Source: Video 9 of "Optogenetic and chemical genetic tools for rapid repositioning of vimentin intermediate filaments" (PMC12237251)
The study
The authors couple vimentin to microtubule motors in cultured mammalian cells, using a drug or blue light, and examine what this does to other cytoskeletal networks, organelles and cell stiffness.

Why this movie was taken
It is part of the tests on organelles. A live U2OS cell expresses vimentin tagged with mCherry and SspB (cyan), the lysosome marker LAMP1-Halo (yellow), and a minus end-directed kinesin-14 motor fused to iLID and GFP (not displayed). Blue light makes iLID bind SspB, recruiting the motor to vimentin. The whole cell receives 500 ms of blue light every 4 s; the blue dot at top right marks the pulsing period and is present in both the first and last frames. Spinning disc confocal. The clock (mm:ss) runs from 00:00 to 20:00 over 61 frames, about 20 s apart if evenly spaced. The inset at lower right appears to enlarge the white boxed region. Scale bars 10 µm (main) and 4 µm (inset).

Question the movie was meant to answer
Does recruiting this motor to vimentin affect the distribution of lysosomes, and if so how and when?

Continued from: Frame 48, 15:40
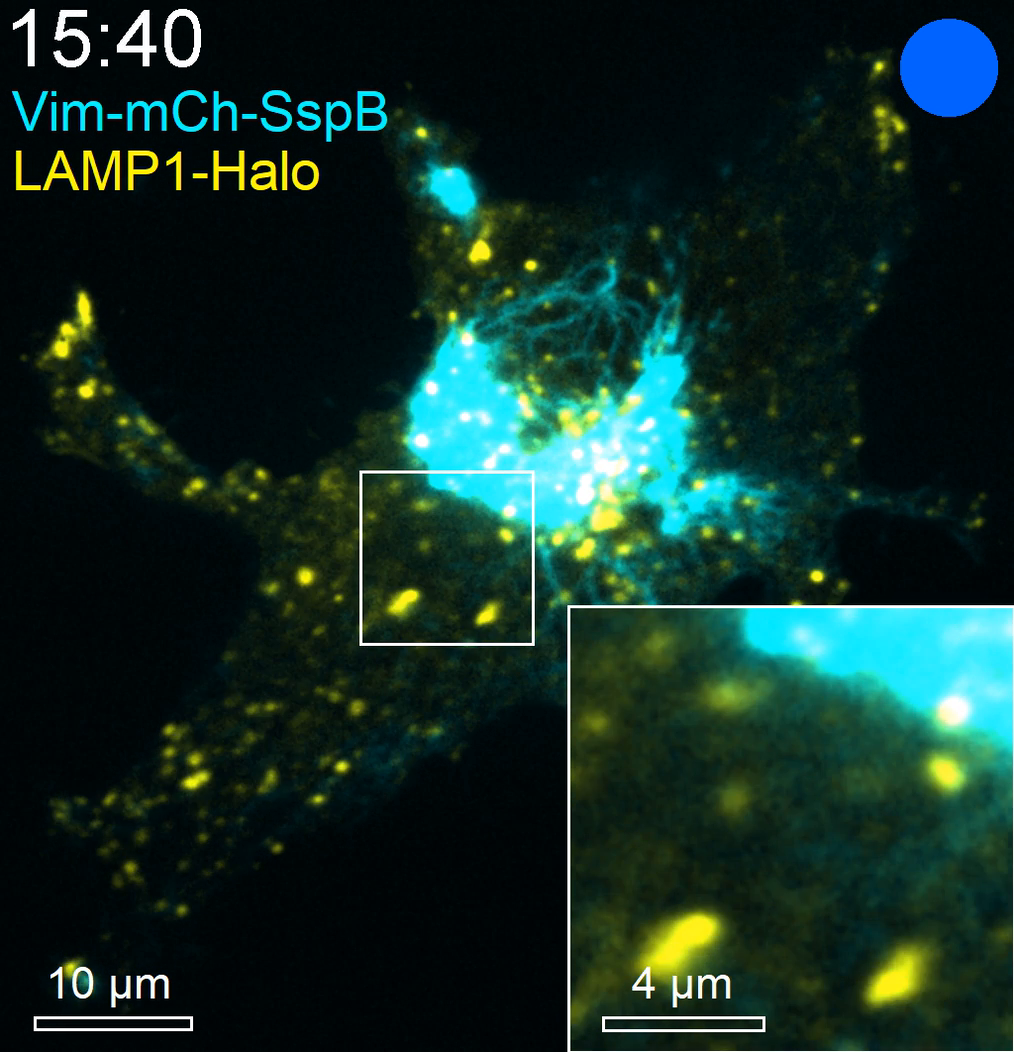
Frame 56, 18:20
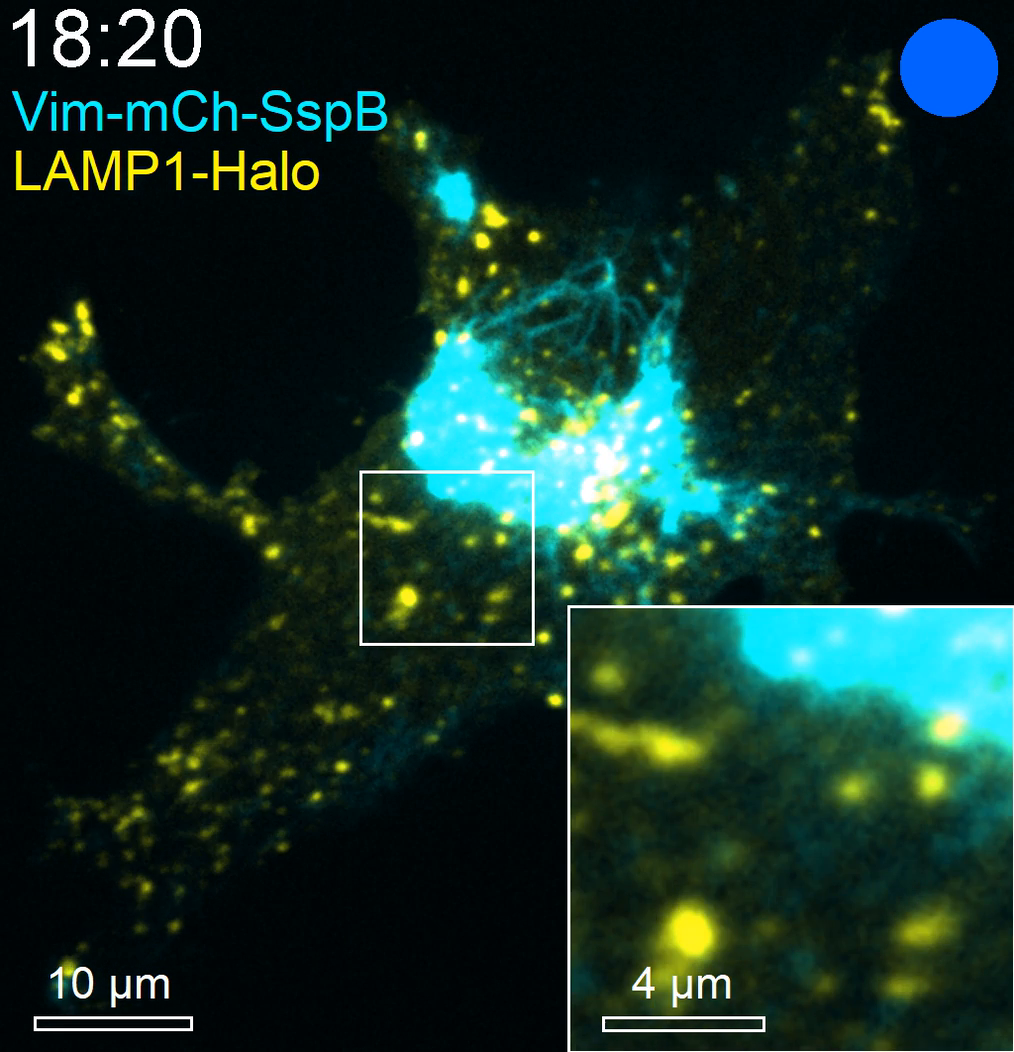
Vimentin stays at its plateau while lysosomes beside it keep changing shape and position, so membrane traffic continues under steady motor recruitment. Kinesin-14 probably now adds only slow tightening: the right-hand aggregate shortens against the main mass, and the filaments over the nucleus and the upper-left clump remain.

The LAMP1 body that travelled outward rounds up by 16:40 and then stays put, so its outward run has paused. Its neighbour breaks into fainter pieces from 17:20, again more like a cluster or tubule than one fixed organelle. Nearer the mass, a faint LAMP1 spot stretches from 17:00 into a streak about 3 µm long by 18:20, swinging its angle on the way. Motors pulling a tubule along microtubules could do this, as could lysosomes lining up on a track.

The lysosome held at the mass's margin shows less vimentin overlap by 18:20, so it may be working free. More lysosomes gather near the upper-left clump, while distant tips stay populated.

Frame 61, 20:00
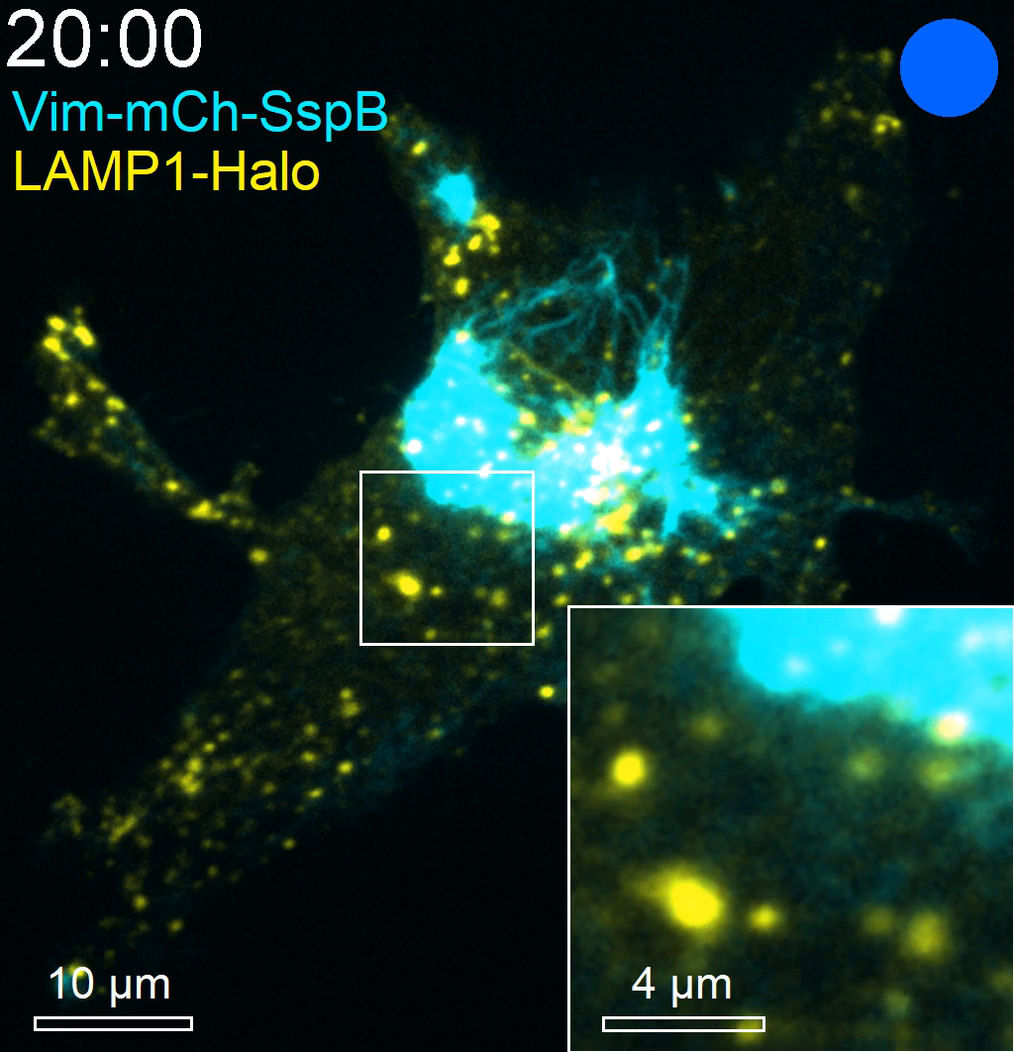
Vimentin stays collapsed to the end of the movie, while lysosomes next to it keep remodelling, so recruited kinesin-14 is probably holding a jammed network without stopping membrane traffic. The LAMP1 streak shortens to a rod by 19:00 and a compact spot by 19:20, fitting a recoiling tubule or regrouping lysosomes. The rounded body opens into several lobes at 19:00, regathers by 19:20, stretches, and has a small punctum beside it at 20:00. This favours a dynamic cluster, though fission of one lysosome is possible.

The lysosome at the mass's margin has not worked free, as I suggested; it still overlaps vimentin.

Over 20 minutes, vimentin collapse has redistributed lysosomes only partly and not steadily inward. Bright LAMP1 signal drew in by roughly 1 µm on average until about 08:00, then spread back to about its starting distance while vimentin stayed collapsed. Many lysosomes lie in or beside the dense mass, apparently trapped or crowded locally, yet the lower-left cytoplasm holds more than at the start and the left protrusion is brighter. The inward shift is small, some LAMP1 signal is saturated, and there is no dark control, so its cause stays open.

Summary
Blue light should bring kinesin-14 onto vimentin, so that many motors pull its filaments toward microtubule minus ends; the motor itself is not displayed. At 00:00 vimentin spreads into most protrusions, with a dense mass already beside the nucleus. Nothing much moves until just after 01:00; in another movie of this study the same motor acts within about 10–20 s of light, so pulsing may have begun later than the marker implies. Filaments then gather below the nucleus, and by 02:40 the lower-left cytoplasm has lost most of them. By 04:00 vimentin also collects in separate clumps toward the right, and by 10:20 the main mass forms a compact cup. Collapse plateaus by about 13:00–15:40, probably because the remaining network is jammed, anchored or disconnected.

Lysosomes share the microtubules but do not follow vimentin as one population. Many lie within or beside the mass, while others occupy cleared cytoplasm and distant tips. LAMP1-marked bodies keep moving and changing shape, and one moves about 5 µm outward between 13:00 and 15:20, so lysosome transport continues. In U2OS cells, perinuclear vimentin binds the ER protein RNF26 and helps hold endolysosomes near the nucleus, and losing vimentin disperses LAMP1 (PMC10505911). Such an ER link, as well as caging, could retain some lysosomes in the mass.

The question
Partly answered. Vimentin collapse is accompanied by local, uneven lysosome redistribution, without collapse of the whole population. In the first phase, to about 08:00, more lysosomes become embedded in dense vimentin and bright LAMP1 signal draws in by roughly 1 µm on average. It then spreads back to about its starting distance by 20:00, although vimentin stays collapsed. Within the mass LAMP1 shifts to the right-hand part, whose share of bright signal rises from about a quarter to two fifths. Meanwhile many lysosomes occupy vimentin-poor lower-left cytoplasm and the protrusion tips. The 00:00, 04:00, 10:20 and 20:00 frames show this best. Pulsing is marked from the first frame, there is one cell with no dark or motor-only control, and the brightest LAMP1 signal is saturated, so the small inward shift and its cause remain uncertain.

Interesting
1. Lysosomes become more numerous in the lower-left cytoplasm, by roughly half between 00:00 and 20:00, and bright LAMP1 signal in the left protrusion about triples, mostly from 06:00 to 13:00. Vimentin loss may free them for outward transport, although focus, thickening of a narrowing protrusion or ordinary drift could contribute. Confidence is moderate for the change, low for the cause. Track lysosomes in three dimensions with and without light, and in vimentin-null or RNF26-null cells.

2. The cell margin between the left and upper-left protrusions draws inward by about 3 µm, and the neck of the left protrusion narrows from about 7.5 to 3.5 µm. Losing vimentin support may let actomyosin retract it, or the cell may simply be migrating. Confidence is high for the narrowing, low for the cause. Image membrane and actin in dark controls, and inhibit myosin II.

3. The upper-left vimentin clump loses most of its visible strand to the main network by about 06:00, then persists as a rounded island that shrinks and drifts about 2 µm toward the cell body. It may be mechanically disconnected, or lack suitable microtubules. Confidence is high that it persists, low on the reason. Image microtubules and motor together, and sever comparable strands by laser.

4. A smooth, lysosome-poor oval about 7 by 11 µm becomes visible beyond the right arm of the mass as vimentin clears. It may be the nucleus or part of it, in which case the cup lies partly beside the nucleus. Confidence is low; add a DNA dye.

